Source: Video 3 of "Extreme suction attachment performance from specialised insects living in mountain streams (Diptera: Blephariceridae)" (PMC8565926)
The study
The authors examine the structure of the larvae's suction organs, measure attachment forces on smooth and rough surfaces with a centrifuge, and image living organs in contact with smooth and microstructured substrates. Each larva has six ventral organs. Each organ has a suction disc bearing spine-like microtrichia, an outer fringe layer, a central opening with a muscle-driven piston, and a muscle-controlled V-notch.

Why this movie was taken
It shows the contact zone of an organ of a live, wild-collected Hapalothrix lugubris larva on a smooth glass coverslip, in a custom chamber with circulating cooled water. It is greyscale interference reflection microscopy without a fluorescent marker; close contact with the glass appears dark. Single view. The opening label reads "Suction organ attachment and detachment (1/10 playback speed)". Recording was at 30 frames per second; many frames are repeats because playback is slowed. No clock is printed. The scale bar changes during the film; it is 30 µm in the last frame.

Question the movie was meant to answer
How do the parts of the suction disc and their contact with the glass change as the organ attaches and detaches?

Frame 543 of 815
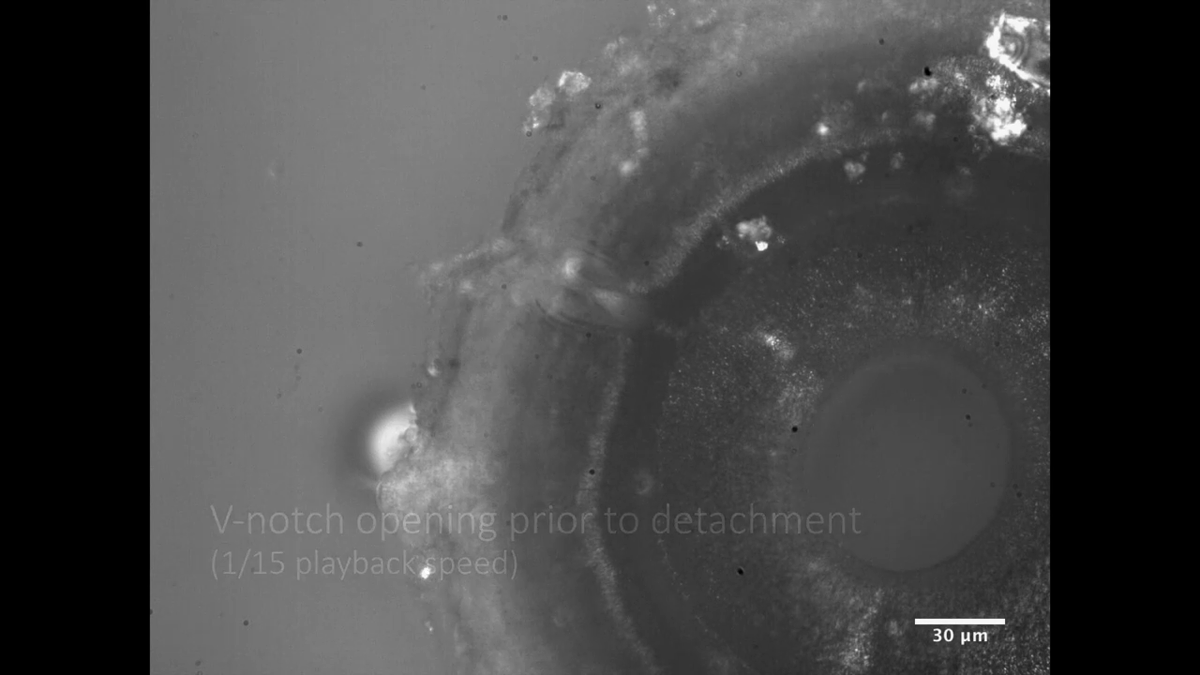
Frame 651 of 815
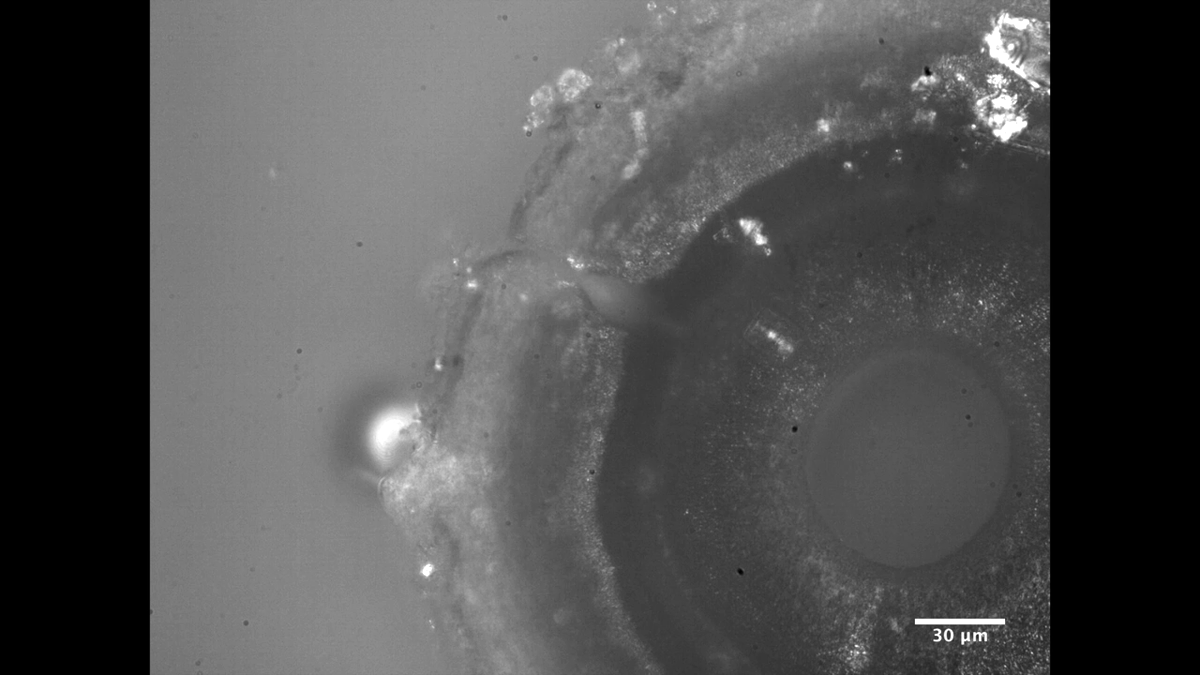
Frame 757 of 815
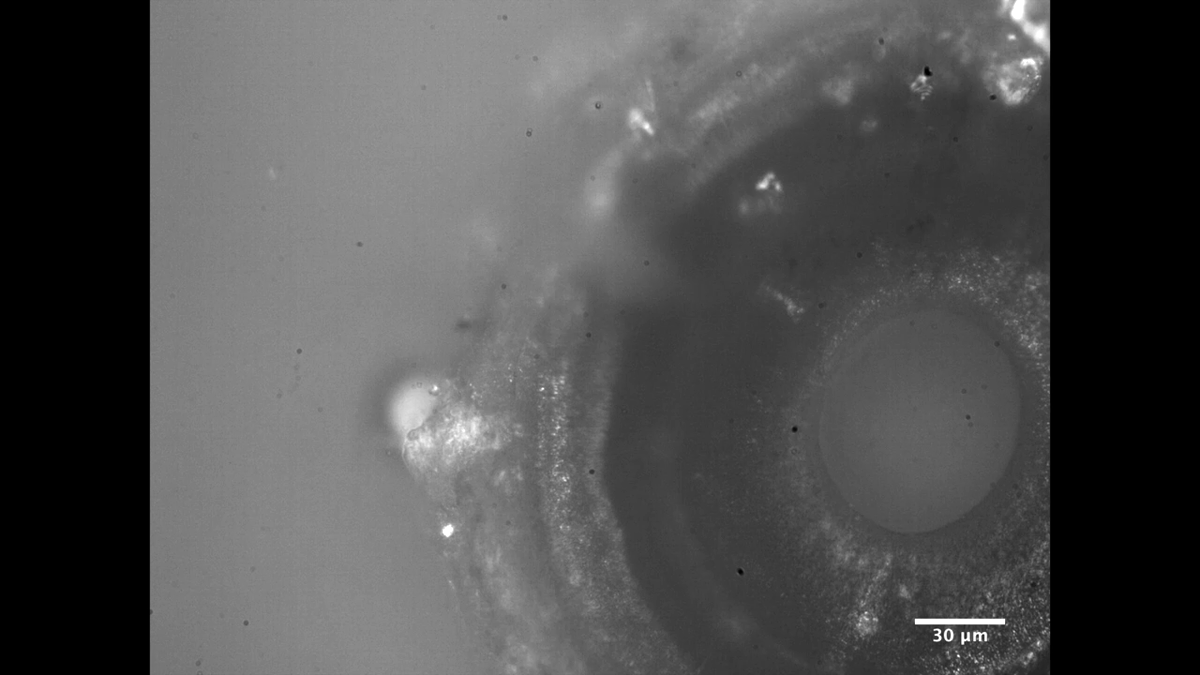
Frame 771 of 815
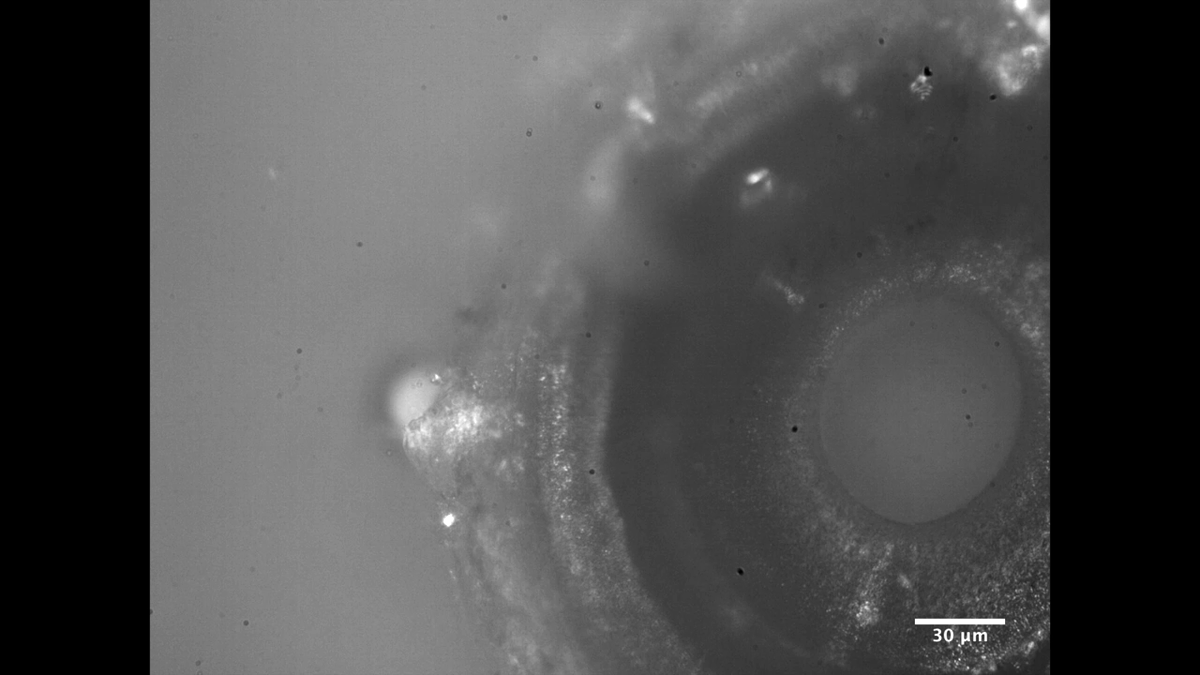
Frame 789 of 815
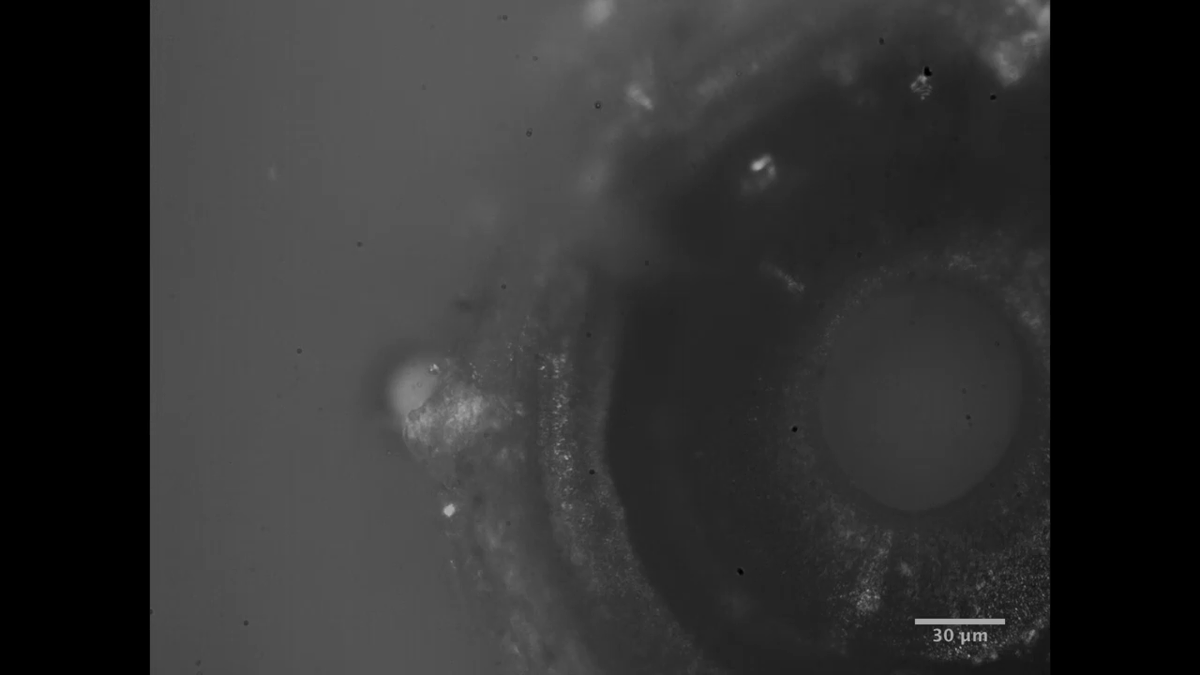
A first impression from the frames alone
Two-stage notch opening: slow inner parting, then a snap within one camera interval. Seen: the pressed folds become a smooth wedge that widens slowly over roughly 0.2 s. Between two successive recorded images the rim ends then swing about 30 µm apart, while the central opening moves less than 1 µm. Inference: slow loading followed by a jump fits a valve held shut by low pressure or by interlocked or adhering lips, which lets go at a threshold. A sudden muscle twitch is the alternative.

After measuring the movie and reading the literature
Sucker notch opens abruptly as its grip loosens
In the one close-up film of a net-winged midge larva releasing its sucker, the disc's contact pattern changed gradually for about a quarter of a second, then the release notch roughly doubled in measured width within one 33-millisecond camera interval, before the organ itself had moved; why it opened so fast was not tested.

What could not be tested comes first. One close-up release was filmed at 30 images per second, without pressure or muscle recording, so no cause can be shown. The notch jump with a still opening is seen in 1 of 1 close-up detachments and not cleanly in the 1 wide-view detachment.

The larva frees a sucker by opening a muscle-controlled slit, the V-notch, in the rim. The first reader saw the slit part slowly, then snap. The snap is real at this time resolution. The bright wedge between the lips measures about 7 um in one image and 14.5-16.5 um in the next, on both usable arcs and at three smoothings, then about 18 um. The lower and right edges of the central opening move 0.25 um or less at that step, and smooth drift of an outer body argues against a cut. The quoted 30 um could not be tracked.

The slow parting of the slit is weak. It amounts to 1-3 um at light smoothing and vanishes at heavier smoothing, although the lip folds do change in the last two intervals. What clearly changes slowly is the disc: a speckled band at the inner border of the rim zone broadens beforehand at 3 of 4 angles at every threshold, for example 7.3 to 20.3 um. A similar band is broad just after re-attachment and narrows as the organ settles, so I infer that a broad band means a less firmly held disc. Speckle left of the central opening fades beforehand and drops most at the jump, but a second patch hardly changes.

A muscle stroke through the notch's apodemes during an ongoing release is the best guess. Sudden letting-go of lips held by pressure or adhesion is a fair rival. Both predict what was seen: the gap widens for one more interval and then levels off. In the first sequence the wedge stays constant, then opens within one or two intervals, but much of the rim lifts and moves at the same time. This neither repeats nor refutes a notch-first jump.

The paper says the V-notch opens actively just before detachment and cites this film, without a time course in the passages or figures opened. Liu 2020 reports ink entering through the nick before detachment; artificial cups can lose their seal abruptly. Kang 2019 could not be read. What remains as new is the order and speed in one event: a reason to film faster, not a demonstrated mechanism.

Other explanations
1. Threshold release of lips held by low pressure, interlocking or adhesion, about 30%. For: at least a doubling in one interval after little or no widening; some inner contact changes in the same interval. Against: loosening precedes it, so a pressure lock may already be weak; only one decisive interval; no zero-pressure comparison.
2. The organ being lifted or dragged tears the notch open, about 8%. For: in the first sequence opening and lifting coincide. Against: in the second, the lower and right edges of the opening move 0.25 um or less at the jump and clear drift begins about three images later.
3. Cut, lost image or focus jump, about 2%. Against: regular holds, smooth drift, steady background contrast. A single silently lost image cannot be excluded.
4. Lips leaving focus inflate the width. Contributes to the exact figure; wedge contrast had already fallen from about 50 to 29 before the jump, but the lips visibly separate.

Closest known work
Nearest opened: PMC8565926, same film; active opening just before detachment. Left as new: the measured time course, i.e. gradual disc change first, then a step within one interval. PMC7286893, Liu 2020 (passages opened): in Blepharicera, ink enters through the nick when the sucker is about to detach; no timing found. PMC8942358 (passages opened): artificial underwater cups can detach abruptly when the lip buckles and opens channels; passive, no notch or muscle. PMC9944885 (opened): no matching passage. Not read: Kang et al. 2019 (BMC Zool 4:10, active detachment in Liponeura; not returned by searches) and Frutiger 2002; either may already describe the timing.

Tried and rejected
Slow notch widening as a firm finding: rejected, because it depends on smoothing. Lip landmark matching: failed, so no 30 um displacement is claimed. Circle fits of the piston and an early disc centre were wrong; notch widths, sectors and bands were redone with the corrected centre, opening motion with edge profiles. Sector angles of a check replaced by a check. Brightness of the opening rises gradually with no unique step, so it is not evidence of pressure release. A check used a wrong scale for the first sequence, so only relative widths are quoted from it.

